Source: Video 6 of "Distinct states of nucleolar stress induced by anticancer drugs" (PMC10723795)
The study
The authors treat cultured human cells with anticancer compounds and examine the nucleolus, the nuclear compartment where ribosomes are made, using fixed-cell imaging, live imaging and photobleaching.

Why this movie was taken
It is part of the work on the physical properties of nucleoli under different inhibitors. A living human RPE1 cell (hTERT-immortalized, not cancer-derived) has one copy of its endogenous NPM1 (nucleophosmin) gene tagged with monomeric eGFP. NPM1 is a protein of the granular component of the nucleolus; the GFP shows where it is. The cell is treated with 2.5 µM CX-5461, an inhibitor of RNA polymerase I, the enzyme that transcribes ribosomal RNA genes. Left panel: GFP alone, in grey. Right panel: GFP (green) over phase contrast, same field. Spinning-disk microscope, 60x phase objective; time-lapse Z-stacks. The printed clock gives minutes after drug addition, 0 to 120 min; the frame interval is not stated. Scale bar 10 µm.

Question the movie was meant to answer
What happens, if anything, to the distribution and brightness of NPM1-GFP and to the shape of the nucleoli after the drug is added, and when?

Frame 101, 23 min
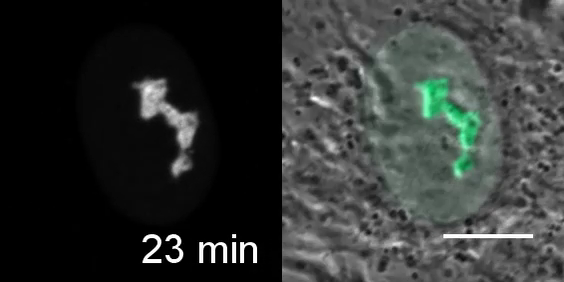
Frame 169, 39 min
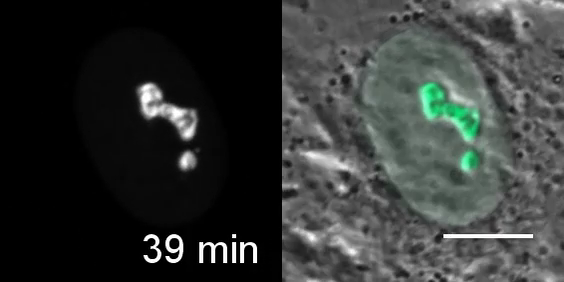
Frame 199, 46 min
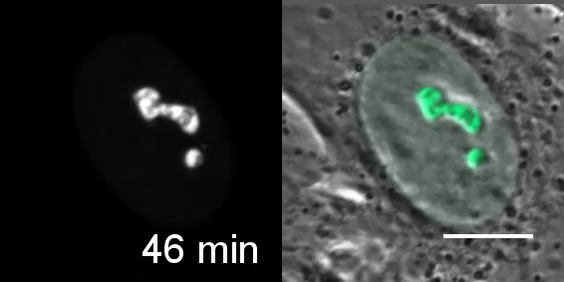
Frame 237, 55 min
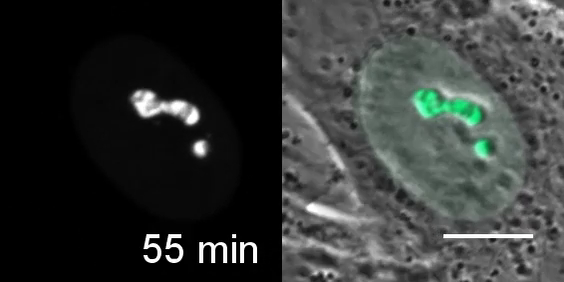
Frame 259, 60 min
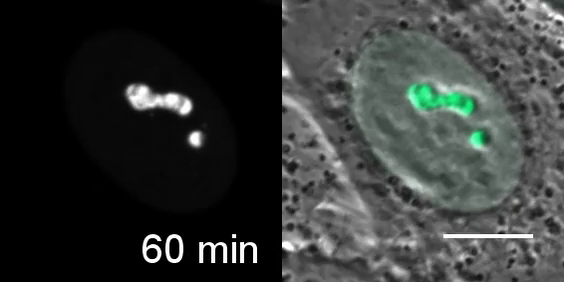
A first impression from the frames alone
Two necks in one nucleolus meet opposite fates: one pinches off, the other waits and then fuses. Seen: both necks thin early. The neck to the end lobe breaks by about 36 min and the freed lobe does not visibly recoil. The other neck persists at a steady joined length near 8 µm until about 55 min, then thickens and fills, giving one oval by 90 min. Inference: the outcome may depend on whether a neck falls below a critical width before the granular component becomes free to flow. Drug-treated nucleoli could then fragment or merge depending on starting geometry or rDNA spacing. The pause before fusion also hints at a restraint that is released, not just slow viscosity.

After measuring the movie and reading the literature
One nucleolus neck snapped, a thicker one merged
In one cell treated with a drug that blocks ribosomal-gene transcription, the thinner of two bridges in a three-lobed nucleolus broke at about 35 minutes, while the thicker one stopped thinning and its two lobes later rounded up into one body.

The tests that would settle the cause cannot be run here: many necks scored for width and fate, an rDNA label in this cell, the 3D stack, and an untreated control. One available test went against the simplest idea. In the nucleolin movie a neck starting at 1.9-2.2 µm, as narrow as the one that breaks here, survived.

When RNA polymerase I is blocked, nucleoli shrink, round up and move ribosomal genes into surface caps. This movie follows one three-lobed nucleolus, and the first reader's description of its two necks holds.

The neck to the end lobe starts near 1.9 µm and is unresolvably thin by 24-26 minutes. Its signal falls from 49 to 20 between 34 and 35 minutes, so it breaks at 34-36 minutes. The upper-middle neck thins from 3.2 to 1.3 µm by 28 minutes, stays near 1.4 µm until about 60, then widens. The breaking neck is thinner in 37 of 37 images at 6 of 6 thresholds. Thinning rates agree at relative thresholds but not at low fixed ones, and the lobes erode unequally, so uniform shrinkage is not shown.

Two details need correcting. The wait is not a standstill: the joined body shortens by 0.025 µm per minute from 37 to 55 minutes, then about four times faster after 64. And although the freed lobe stays put, the gap grows from 0.6 to 2.0 µm, so the other stump probably retracts. The lobes that 'fuse' were never apart.

The simplest account is shrinkage that exhausts one neck before thinning stops, followed by rounding. A restraint that is later released is weaker: a long wait appears in neither of the two other CX-5461 movies. Both show narrowing then absorption, and in the UBF movie ribosomal-gene spots leave the neck before rounding. Pinch-off appears in 0 of those 2; flavopiridol disperses the nucleolus. Nuclear rotation during the wait and different neck composition remain open.

Figure 6D shows this cell before and after both events, but the text reports only NPM1 concentrating; Figures 3 and 7 show the round, capped end state. Rounding and blending of granular territories after Pol I inhibition are published, most closely in PMC8015717 (also 35, 37). HeLa cells showed no CX-5461 fragmentation at one hour. What remains new is modest: timed neck widths and one interphase lobe detachment, in one cell.

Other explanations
1. rDNA/chromatin anchors hold lobes and their release ends the pause (20%). For: ~4-fold acceleration; freed lobe stays fixed; dark NPM1-poor patches at lobe tips. Against: long pause in 0 of 2 other CX-5461 movies; area and solidity change steadily during it; no rDNA marker here.
2. Ordinary viscous relaxation of a bent, internally lobed body explains the slow phase (45%). For: body straightens (solidity 0.77 to 0.83 by 58 min). Against: neck B flat for ~25 min. Can coexist with the best explanation.
3. Local composition: neck A is NPM1-poor or lies between rDNA clusters, so breaks regardless of width (25%). For: it dims early on one side; a similar-width Video 1 neck survives; end lobe erodes slowest. Against: untested, no UBF in this cell.
4. Capillary pinch-off of neck A rather than erosion (20%). Not separable at this resolution.
5. Nuclear rotation (axis ~16° to 42°, 36-60 min) affects the wait (10%). Overlaps it; not excluded.
6. Broken neck left the focal depth (<5%). Maximum projection; gap exceeds 2 µm; stack range not stated.
7. Saturation (<5% for shape). It does exaggerate filling; the low-threshold outline still shortens.
Causes overlap, so these do not sum to 100%.

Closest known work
All opened as passages.
PMC8015717 (nearest): RPE1; Pol I inhibition (AMD, BMH21, CX5461) withdraws each NOR to a cap, constraints on territories are removed and granular material blends (live, 10-45 min after AMD). Differs: no neck widths or pinch-off.
PMC11089468: aspherical shape from fixed FCs and rRNA flux; rounding with actinomycin D. No neck fate.
PMC10513380: BMH-21 live imaging, NPM1 area falls, sphericity rises; fragments tied to mitosis; infers higher viscosity, opposite to the source paper. No interphase pinch-off.
PMC9385865: CX-5461 in HeLa, compaction from 15-20 min, nucleolar number unchanged, no fragmentation at 1 h. Here 1 lobe detaches.
PMC5708645: AMD never fuses separate nucleoli and positions stay fixed, as for the freed lobe.
PMC6879204: untreated fusion takes hours; neck grows as t^1/2, unlike this stall.
PMC8613291: simulated chromatin hinders coalescence.
Left as new: timed neck widths and one interphase lobe detachment beside one merger in the same nucleolus.

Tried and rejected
Equal thinning of both necks: first read from one relative threshold, rejected as threshold-dependent. Starting width as sole predictor: contradicted by Video 1. Complete standstill during the wait: rejected. Recoil of the end lobe: rejected within ~0.3 µm, though the gap opens. Skeleton length: unstable, replaced. A check areas after ~75 min: crop error, not used. A check: crashed, rerun as a check. No viscosity fit: area falls and a dim nub persists. Literature searches; none found opposite neck fates, a limited search.

